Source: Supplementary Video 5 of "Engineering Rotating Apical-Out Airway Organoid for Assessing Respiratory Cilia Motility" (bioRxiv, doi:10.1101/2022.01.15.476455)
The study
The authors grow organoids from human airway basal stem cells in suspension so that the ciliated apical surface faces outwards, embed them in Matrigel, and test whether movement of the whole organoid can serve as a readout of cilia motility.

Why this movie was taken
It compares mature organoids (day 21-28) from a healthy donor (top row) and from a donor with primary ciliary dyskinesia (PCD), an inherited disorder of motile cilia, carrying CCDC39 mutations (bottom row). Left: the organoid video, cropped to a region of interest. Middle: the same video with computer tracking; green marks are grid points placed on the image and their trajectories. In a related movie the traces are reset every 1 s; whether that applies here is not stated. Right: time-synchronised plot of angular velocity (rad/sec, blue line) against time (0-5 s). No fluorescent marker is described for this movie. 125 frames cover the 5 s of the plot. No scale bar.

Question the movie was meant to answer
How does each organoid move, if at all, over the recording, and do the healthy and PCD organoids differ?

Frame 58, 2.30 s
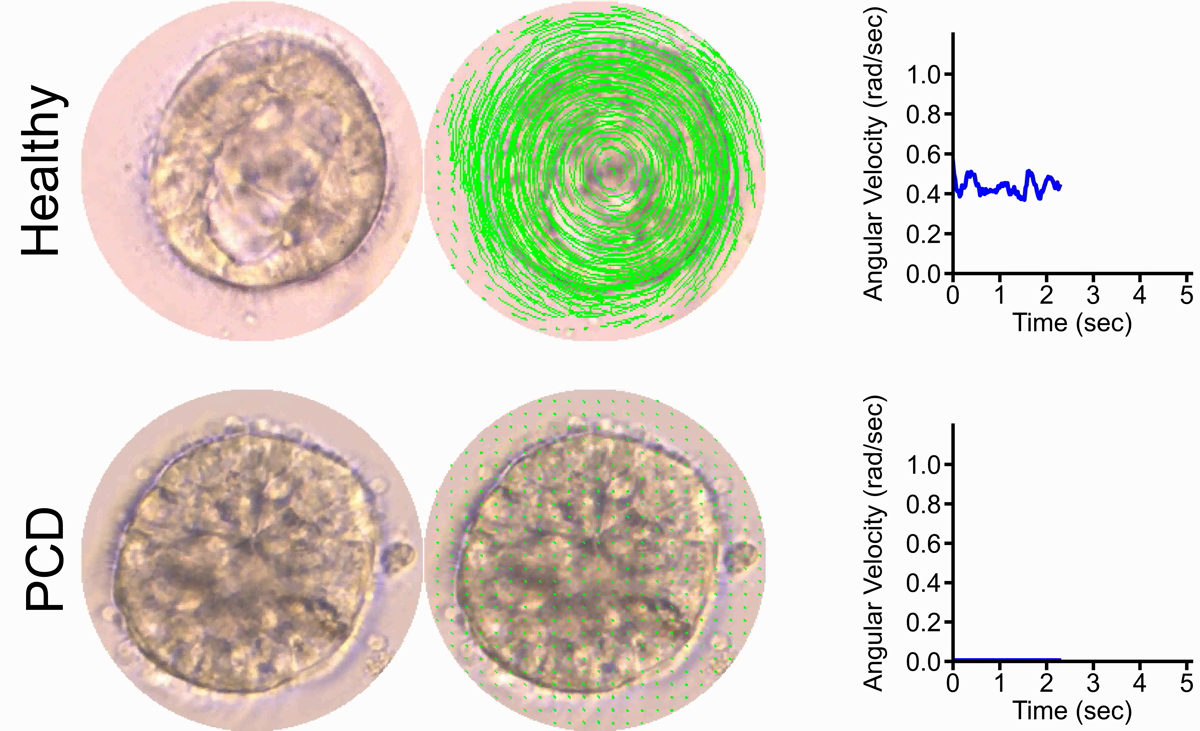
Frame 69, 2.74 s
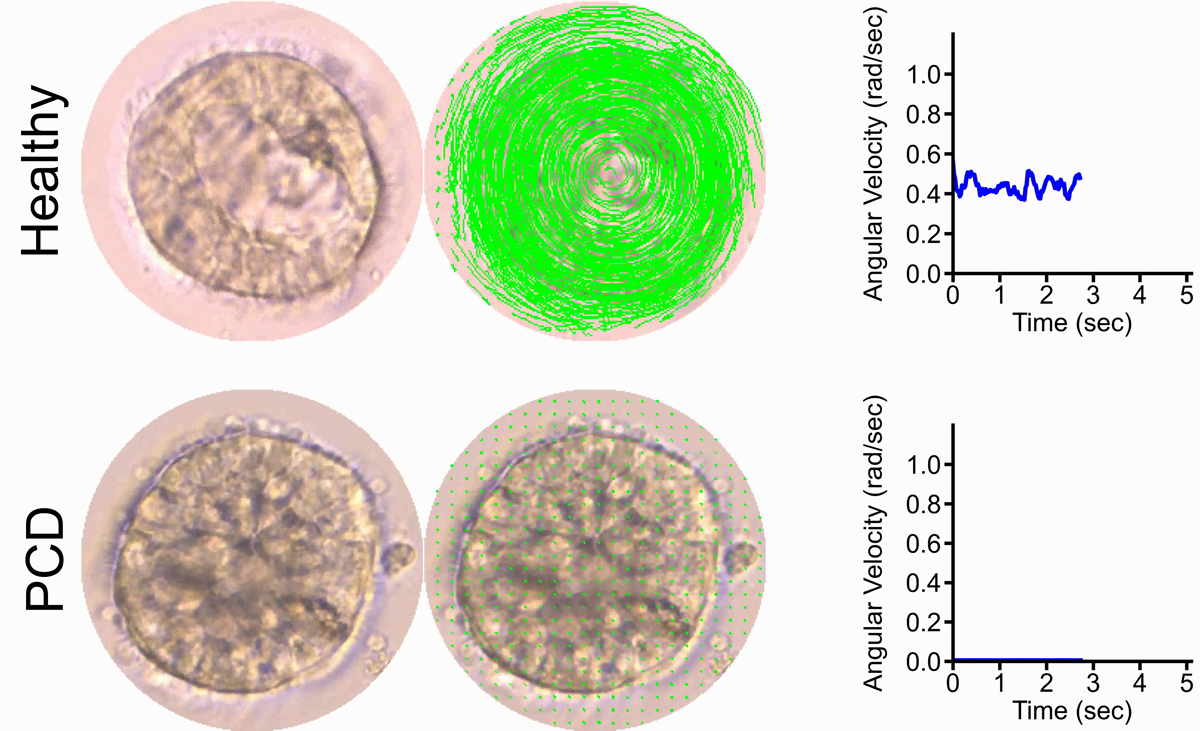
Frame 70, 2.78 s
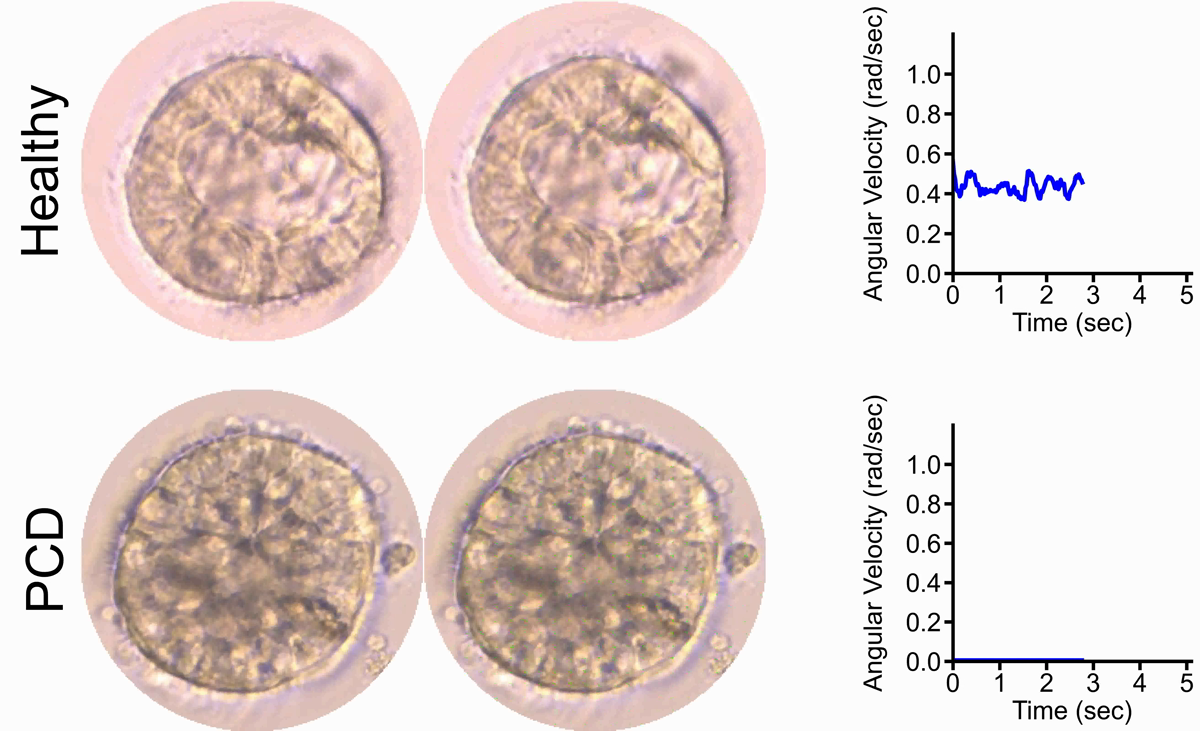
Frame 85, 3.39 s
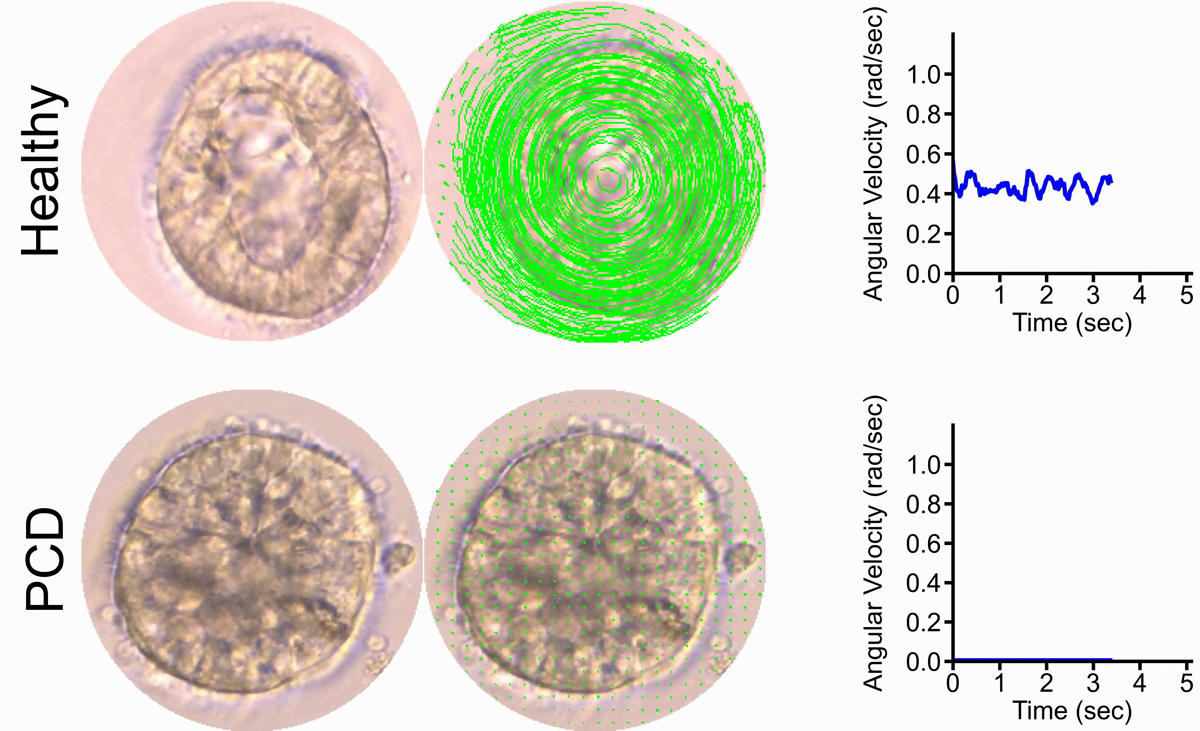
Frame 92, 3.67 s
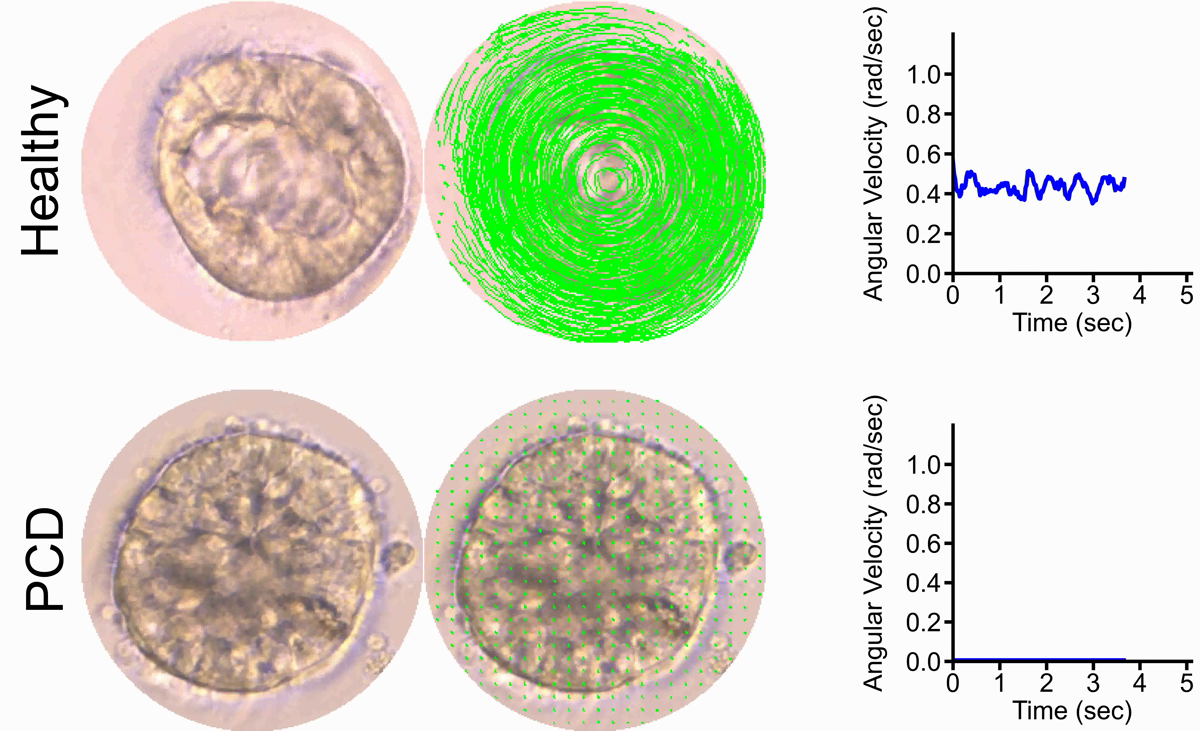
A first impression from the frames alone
Small free bodies outside the epithelium drift with the spin, but much more slowly. A small round body outside the wall moves along the lower margin at about 1.98-2.54 s. A small dark body moves from the lower margin up the lower flank at about 3.55-4.60 s. Both go counterclockwise like the organoid. By eye, the second covers very roughly 25 degrees while the epithelium turns well over 150, and tracked points in this zone also trace arcs in the direction of the spin. The notes infer slip from the tracks but never follow a free body. From established physics, a sphere with evenly distributed cilia, turning freely without external torque at low Reynolds number, should push fluid backward past its surface and leave almost no net swirl. Co-rotating surroundings are therefore not the simplest expectation. My inference is that bare epithelium, mucus or matrix strands drag material forward, that the organoid is not truly torque-free in its pocket, or that the bodies are tethered or lie in softened gel. If real, the flow field tells how and where cilia push, which whole-organoid speed cannot.

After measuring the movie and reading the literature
Debris circles slowly with the spinning airway organoid
In 2 of 4 spinning, cilia-covered human airway organoids examined, small bodies just outside the wall could be followed, and they were carried round in the direction of the spin at roughly one tenth to three quarters of its rate; why is untested.

Cilia on the outside of a gel-held airway organoid make it spin. Motion just outside could show what they push on. First, what is missing: no beads, no depth, no cilia direction, no body followed beside a stopped organoid, and the one automatic test of slope sign failed. The motion is seen; its cause is untested.

In the healthy organoid of this movie, 4 of 4 bodies I followed go round with the spin. The organoid repeats its appearance every 44 frames, about 8.2 degrees per frame counterclockwise. A bright round body, visible in 25 consecutive frames, covers 133 degrees while the organoid turns 195. A dark one covers 54 while the organoid turns 280. Two others go at about 0.38 and 0.17 of its rate. A speck at the edge stays within 0.2 degrees, so the view is not drifting. The reader's 'much more slowly' fits the dark bodies; the bright one moves at two thirds of organoid rate.

It recurs in one further organoid, in both recordings of the untreated pair in Supplementary Video 4, at roughly 0.2 and 0.14 of organoid rate, read by eye. That makes 2 of 4 rotating organoids. Video 2 is equivocal: lodged cells wobble without travelling. Video 3 has no usable body.

Some results cut the other way. Blind linking gave 5 of 45 tracks clockwise, short and unchecked, and many of the other 40 are wall fringe. Optical flow put the organoid at 5.5 degrees per frame, which would abolish the bright body's lag; recurrence shows that figure is too low. Bodies at similar radius differ twofold, and the bright one slows as the wall nears, so no simple shear layer is shown.

The plain account is debris in a fluid or softened layer dragged by the turning organoid. A torque-free sphere with even slip should leave no outer swirl; the Volvox model, the nearest paper I opened, also sets total torque to zero. Forward motion thus suggests cilia bearing on solid gel, uneven cilia, or stirring by an off-centre body. I lean to gel contact, but nothing here separates them.

The authors mask the surroundings, say cilia propel against the gel, and reprint the tracking in Figure 5F without comment. I viewed Figures 3, 5 and S4; Figure 4 stayed unopened when calls ran out. What is left as new is the carried debris itself. The plot's 0.43 rad/s disagrees with about 3.5 from its own time axis, so I give ratios only.

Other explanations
(1) Patchy cilia or bare epithelium, torque-free as a whole with backward flow elsewhere (0.25): coverage averages about 80% in Fig. 5C; one focal plane only, so backward flow could be missed, and 5 of 45 blind tracks were clockwise and unchecked. (2) Non-round, off-centre organoid stirring fluid (0.25): gap and bulge change every turn, and B is fastest when the gap is smallest; A does not follow this. (3) Slipping mucus coat or strands (0.12): no strand seen; a coat could carry bodies at partial rate. (4) Bodies on the out-of-plane organoid surface (0.03): would share the mean turning rate; B lags over 280 deg. Less firmly excluded for C, seen in 9 frames. (5) Focus changes or stage drift (0.02): A continuous over 25 frames, S1 still. Mechanisms 1-3 can act together.

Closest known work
Nearest opened: PMC5070036 (Squirmers with swirl, Volvox; passages). Same: a sphere turned by surface cilia with azimuthal swirl and zero total torque. Differs: model of a free-swimming alga, no gel, no debris. Left as new: forward-carried debris beside gel-held airway organoids, 2 of 4 examined. Abstracts only, not opened: PMC11888266 (ciliated airway tissues, motility linked to shape and cilia distribution); PMC5510807 and PMC5510810 (bead flow over nasal cilia); PMC10762242 (gel degrades around apical-out nasal organoids); PMC9089294 (apical-out airway organoids). Absence from print rests on six searches of open titles and abstracts.

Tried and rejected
Blind extremum tracking from still-frame seeds jumped onto the epithelium for A and C and onto other texture for the second static speck; redone from zoomed positions. Optical flow (5.5 deg/frame) rejected as an underestimate because the pattern recurs at 44 frames. First polar correlation had spurious jumps. Shear-slope test returned NaN for all body windows and 6.25 deg/frame for the organoid ring, which again underestimates. SV2 cluster roll could not be measured, its axis flips. SV3 shows only organoid-slope or static streaks.

